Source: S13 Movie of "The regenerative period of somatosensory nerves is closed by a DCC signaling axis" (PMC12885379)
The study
The authors use a laser to cut the central axons of dorsal root ganglion (DRG) neurons, which run into the spinal cord, in zebrafish larvae of different ages. They test what DCC, cAMP and Rac1 signalling do in regrowth, and use calcium imaging to assess the sensory circuit.

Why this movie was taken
It is the uninjured example for the calcium assay. A 5 days post fertilization Tg(NeuroD:Gal4+myl7:GFP);(UAS:GCaMP6s) larva is mounted on its side in a thin layer of agarose, after recovery from anaesthetic. GCaMP6s (shown in grey, brighter when calcium rises) is in DRG and spinal neurons. Single panel; frames are maximum projections of a 40 µm stack (2 µm steps) containing the DRG and roughly half of the spinal cord. There are 24 frames, 5 s apart, with the clock printed from 5 to 120 s. By the methods, 23°C water is added just before frame 8 and later removed, and 4°C water is added just before frame 16 and left in. A red open circle, where shown, marks the DRG. Scale bar 10 µm.

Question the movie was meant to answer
Does calcium change in DRG neurons and in spinal neurons during the water additions, in which cells, and with what timing relative to each other?

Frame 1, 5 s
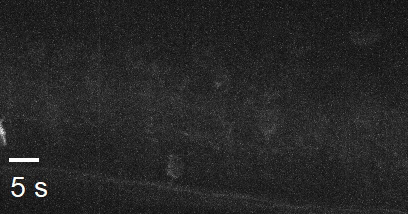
The system is a spinal sensory circuit in an uninjured larva. Each dorsal root ganglion (DRG) holds only a few neurons at this age. Every neuron sends one axon branch out to the periphery and a central branch into the dorsal spinal cord, where it releases glutamate onto spinal neurons. When a stimulus depolarises a DRG neuron, calcium enters through voltage-gated channels, and spinal targets that are driven hard enough to fire should show their own rise. GCaMP6s reports both. The 23°C water tests for responses to touch or flow and the 4°C water adds cold, though Rohon-Beard neurons in the cord could also carry skin input. At 5 s per frame, the movie can order slow responses but cannot resolve a synaptic delay of milliseconds.

Before any water is added, the circuit is mostly quiet. A faint rounded soma, probably the DRG although no circle marks it here, lies ventral to the cord, just above a thin line that may be an axon bundle. Within the cord, a few spinal somata barely rise above the noise, as expected for GCaMP6s at resting calcium, and a faint, broken stretch of beads just dorsal to the DRG hints that some longitudinal axons are weakly active or were active just before. One structure cut off by the field's edge is already bright; a single frame cannot tell whether it is an active neuron, strong expression or autofluorescence.

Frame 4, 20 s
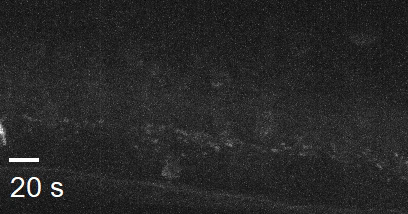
Spinal neurons are active on their own before any water arrives, so this circuit has a spontaneous baseline. At 10 s one soma in the ventral part of the visible cord, dorsal to the DRG, brightens along its rim, and a smaller cell farther along the cord brightens weakly in the same frame. By 15 s the larger soma has dimmed and the small cell is back at rest, and by 20 s both are quiet, which fits a brief burst of firing followed by calcium clearance. At 20 s a beaded row appears along the cord just dorsal to the DRG, running nearly the length of the field. These are probably varicosities of longitudinal axons filling with calcium together.

The DRG soma stays near its resting level, so nothing here suggests that it drives this activity. It shifts by about 1 µm at 20 s while somata in the cord hold their places, so there was a small local movement; a spontaneous motor command could explain both movement and beads. Because the cord itself barely moved, a real calcium rise is more likely than a changed view of the axons.

The structure at the field's edge stays steadily bright, favouring strong expression or autofluorescence over transient firing.

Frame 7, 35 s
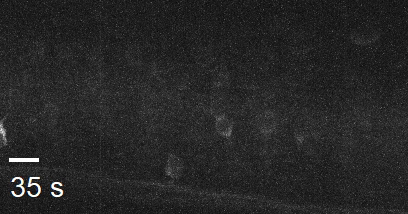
Spinal neurons keep firing on their own, now as single cells and a pair rather than along the whole cord. The beaded row is gone by 25 s, so whatever filled those varicosities was brief; calcium clearance and GCaMP6s decay within a few seconds could explain this. In its place one small soma in the dorsal half of the cord brightens along one side at 25 s and is dark again by 30 s.

At 30 s the same ventral soma that fired at 10 s brightens again, this time for two frames, losing about a quarter of its rise by 35 s. Its signal forms a rim because GCaMP6s is largely excluded from the nucleus. Lasting across two frames suggests repeated spikes rather than one. The smaller cell farther along the cord brightens with it at 30 s, as it did at 10 s, and fades with it by 35 s. The two therefore tend to be active together, probably because they share an input or are coupled; they may be interneurons or motor neurons.

The DRG soma shows no clear rise before either cell, so intrinsic or descending drive is more likely than DRG input. Water has not yet arrived, so later spinal responses must be judged against this variable baseline.

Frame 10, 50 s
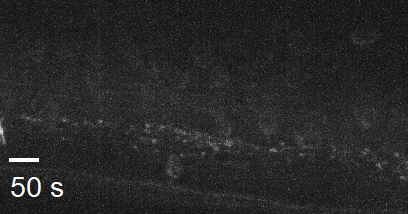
Longitudinal axons in the cord fire again as the 23°C water arrives, while the DRG soma shows no matching rise. The beaded row just dorsal to the DRG fills along nearly the whole field at 40 s, weakens at 45 s and strengthens at 50 s. This dip and recovery suggest at least two bouts of calcium entry into varicosities rather than one slow decay. The DRG stays in place throughout, so movement is now a less likely explanation for the beads.

The ventral soma that was bright at 35 s has faded by 40 s, and no other soma brightens strongly with the beads. Their parent cell bodies may therefore lie outside this field, for instance in the hindbrain if these are descending axons.

Touch or flow could have driven this through Rohon-Beard cells, the lateral line or other DRGs. But a similar row lit at 20 s without water, so timing alone cannot prove a response, and a weak DRG signal could be missed.

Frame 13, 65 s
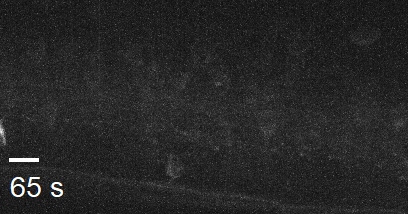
The spinal axons return toward rest after the 23°C water, with no clear DRG response. The beaded row falls to its resting level at 55 s, returns at 60 s to about 60% of its 50 s rise with several beads in the same places, and keeps only about a quarter by 65 s. Its parent axons therefore probably fired another, smaller bout. At 55 s the structure at the field's edge shows slightly more of itself than at 50 or 60 s, so the larva may have moved a little between these frames. Spinal somata and the DRG, however, stay within a fraction of a micrometre of their earlier places, which makes real calcium clearance more likely than hidden varicosities.

In the very frame when the row goes dark, the ventral soma that fired before the water brightens again, more weakly, and the small cell farther along the cord shows faintly with it. This repeats their earlier joint activity, so it need not be a response to water.

The DRG soma is about a third above its resting signal at 55 s, then returns to its earlier level by 60 s. That is too small and brief to call firing with confidence, and it follows the axonal signal rather than leading it. The mild stimulus therefore probably did not strongly recruit this DRG, although brief spiking could be missed.

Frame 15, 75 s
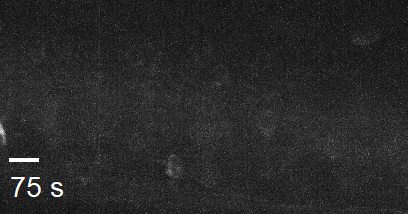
Spinal activity falls back to scattered single cells before the cold water arrives, and the DRG still shows no convincing response. At 70 s one small soma in the dorsal half of the cord, dorsal to the DRG, brightens along one side, then is lost by 75 s. It lies where a soma lit briefly at 25 s, so it is probably the same cell firing again. A few neighbours show faintly, but the beaded longitudinal axons do not refill. Because this cell was active before any water, intrinsic drive explains it at least as well as a late effect of the 23°C water.

At 75 s the DRG soma has a crisper rim around a dark centre, probably the nucleus, and is about a third above its resting signal, but the thin line ventral to it vanishes along its whole length, many cord somata blur together and diffuse light across parts of the cord rises by roughly a tenth. The larva probably shifted in depth, perhaps as water was removed, placing different structures within the stack. A similar jump at 75 s in an injured larva filmed in the same assay supports handling as the cause. The sharper DRG rim therefore cannot be read as a calcium rise, and this shifted view is a poor baseline for the cold response.

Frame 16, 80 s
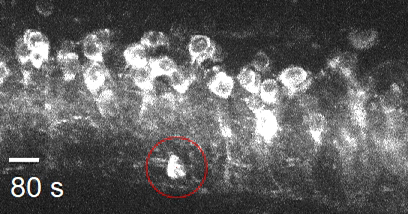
The 4°C water triggers a massive calcium rise across the sensory circuit, in the DRG and the spinal cord together. The DRG soma, whose identity the circle now confirms, goes from a faint rim to a largely saturated cell body. More than twenty spinal somata, most of them dorsal, light up along the cord, with diffuse signal in the neuropil beneath them. Most have bright cytoplasm around a darker nucleus, while one deeper soma is filled throughout.

The DRG keeps its position to within 1 µm. The deeper soma was faintly visible in the same place in the earlier frames and is now saturated too, so a focal shift alone cannot explain the rise, although the lost edge structure shows that some movement occurred and may have brought other cells into view.

Strong firing driven by cold, and probably by touch, fits best. In zebrafish larvae, 4°C water makes DRG and spinal neurons fire during a shivering behaviour (PMC6996490), so some spinal cells may be running a motor programme rather than receiving DRG input directly. Both populations rise within one 5 s interval, so their order is unresolved. Some large dorsal somata could be Rohon-Beard neurons sensing the stimulus directly, and abrupt cooling might also depolarise cells without synaptic input.

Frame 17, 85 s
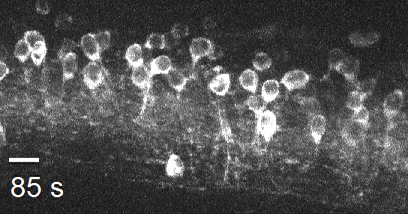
The DRG neuron holds its calcium high while many spinal neurons begin to recover from the cold response. The DRG soma is still largely saturated, so a partial fall could be hidden. In the dorsal cord, filled or blurred somata resolve into cytoplasmic rims around darker nuclei, and the neuropil dims by about a third of its rise. Firing has probably slowed there, letting pumps and exchangers clear calcium, although steadier tissue would also sharpen the cells.

The edge structure is visible again, and the DRG lies within about half a micrometre of its earlier place, so the larva has largely settled. The thin line ventral to the DRG has not clearly returned: the beaded line now visible there runs closer to the cord and is probably another axon with raised calcium. The depth of view may therefore still differ from the start. The deeper soma, faintly visible in the same place before the cold, and the DRG both remain far brighter than then, so the calcium rise is real in at least these cells. By contrast, the ventral soma that fired repeatedly before the cold shows no filled rim; it was either not recruited or has left the imaged depth.

Some active somata taper ventrally, and one in the central cluster appears to send a process into the neuropil. That fits interneurons better than Rohon-Beard cells, whose central axons run along the dorsal cord. Sustained DRG input could be driving them, but direct cooling remains possible.

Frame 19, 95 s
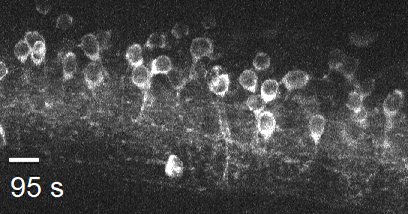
Spinal neurons keep recovering while the 4°C water is still in place, so their firing is probably adapting or losing drive. Cells hold their positions from 85 to 95 s, making real calcium clearance a better explanation than movement. The decline is gradual and uneven, with single somata losing from about an eighth to half of their 85 s rise: the deep soma that was filled throughout becomes a rim around a darker nucleus, one soma beside the central cluster fades almost completely, and several neighbours keep bright rims. These cells may differ in spiking, calcium buffering or GCaMP6s level, and cold itself can slow calcium pumps and the sensor.

The DRG soma remains very bright but has begun to clear calcium too: less of it is saturated at 90 and 95 s, and its unsaturated parts have lost about a quarter of their 85 s rise, against about a third for comparable parts of the spinal cells. Its decline thus starts within 10 s of the first bright frame and is at most slightly behind that of its spinal neighbours. Saturation hides what its brightest part does.

As the neuropil dims, ventrally directed processes stay visible, supporting interneurons among the responding cells, though motor neurons remain possible.

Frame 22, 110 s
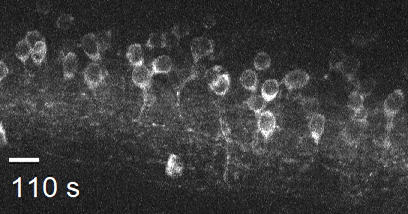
The DRG neuron continues to clear calcium, with the 4°C water still present, and now falls at least as fast as the spinal cells. Its soma, already dimming at 95 s, becomes mottled and has distinctly dimmer parts by 110 s. By then its unsaturated parts keep slightly under half of their 85 s rise, the same share as comparable parts of the spinal cells, so any early lag has closed. Firing has probably slowed through adaptation of cold or touch responses. The DRG therefore cannot be said to recover later than the spinal neurons.

The spinal cells decline slowly together: most rims dim, the neuropil fades, and a few ventral and central somata stay brightest. Everything holds position and the edge structure stays bright, so a focal shift or general bleaching is unlikely.

A short beaded stretch of axon dorsal to the DRG, partly visible already at 95 s, gains new bright beads at 100 s and persists, weaker, to 110 s. It is probably local axonal activity, far more restricted than the earlier rows, although the dimming neuropil also makes thin processes easier to see.

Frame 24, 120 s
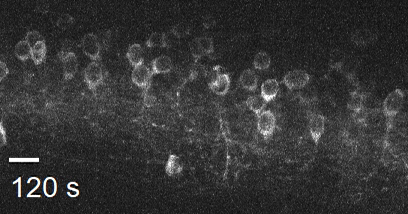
The circuit is still recovering from the cold when the movie ends. The DRG soma loses about another third of its remaining rise between 110 and 120 s, much like the spinal cells, but is still several times brighter over its surroundings than before the cold. Spinal somata, neuropil and the beaded axon stretch also fade. One soma in the central cluster loses much of its rim, while its neighbour and the deeper, ventral soma stay brighter, so recovery remains uneven. No cell clearly fires anew, and positions hold steady.

GCaMP6s normally decays within seconds, so signal lasting 40 s suggests some continued firing, slow calcium clearance in the cold, or both. One thin ventral process keeps its signal down to the DRG's level. It crosses the place where the ventral soma fired before the cold but also continues dorsally past it, so its parent is unsettled and could be an interneuron or a motor neuron.

Overall, the 4°C addition raised DRG and spinal calcium within the same 5 s interval, whereas 23°C water evoked no clear DRG response. This fits a cold-responsive sensory circuit, but neither DRG-to-spinal order nor causation is shown.

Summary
DRG neurons carry skin signals into the spinal cord, where they excite spinal neurons, and GCaMP6s reports calcium entry in both. Before any water, the DRG was quiet while the cord was intermittently active: one ventral soma and a smaller cell farther along brightened together (10 and 30-35 s), a dorsal soma flashed at 25 s, and a beaded longitudinal row, probably axonal varicosities, lit at 20 s. Around the 23°C addition the row lit again (40-50 s), went dark at 55 s, returned more weakly at 60 s and was nearly gone by 65 s, with no clear DRG rise. At 80 s, with 4°C water, the DRG soma and more than twenty spinal somata brightened within one 5 s interval, and the neuropil filled. Most spinal cells began dimming by 85 s, at different rates. The DRG was dimming by 90 s, and by 110 s its unsaturated parts had lost the same share of signal as the spinal cells. Both remained above baseline at 120 s, probably through continued firing, slow calcium clearance in the cold, or both.

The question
The movie answers it partly. Calcium clearly rises in the DRG and in spinal neurons at the 4°C addition: compare 75 s with 80 s, then 85-120 s for recovery. The view shifts at 75 s, and the thin line ventral to the DRG never clearly returns, so some spinal cells may have come newly into view. The DRG and one deeper soma, visible in place before and after, support a real rise. At 23°C the DRG shows no clear response; its small changes at 55 and 75 s are tiny beside the cold response. Spinal axons light at 40-50 s, but a similar row at 20 s preceded any water, so evoked and spontaneous activity cannot be separated. DRG-to-spinal order at 80 s is unresolved at 5 s sampling. The same assay is described as showing spinal cells one frame late in an injured, control-treated larva, so delays of that size could have been seen here. Saturation limits the comparison of decay. One larva cannot establish causation or exclude touch or direct cooling.

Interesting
1. The beaded axons light along nearly the whole field without DRG activation or strong soma signals, and the ventral soma fires in frames when the row is dark. They may be descending axons carrying motor commands. I have moderate confidence that they are axons and low confidence in their origin. Hindbrain backfills, rostral cord transection and simultaneous tail tracking would test this.

2. Cold recruits somata along the whole visible cord, well beyond those nearest this DRG. Input could come from several DRGs, Rohon-Beard cells or the brain, cooling could act directly on spinal neurons, or the cells could be driving the shivering that 4°C water evokes in larvae (PMC6996490). The spread is clear; its cause is unknown. Ablating DRGs, blocking glutamate receptors and cooling an isolated cord would separate these.

3. Spinal cells recover unevenly: by 120 s one central soma has lost much of its rim while a neighbour and the deeper, ventral soma stay brighter. Cell types may differ in adaptation or calcium buffering. I am confident of the unevenness but not its cause, since GCaMP6s level may vary. Subtype labels, faster unsaturated imaging and voltage recording across repeated trials would test it.

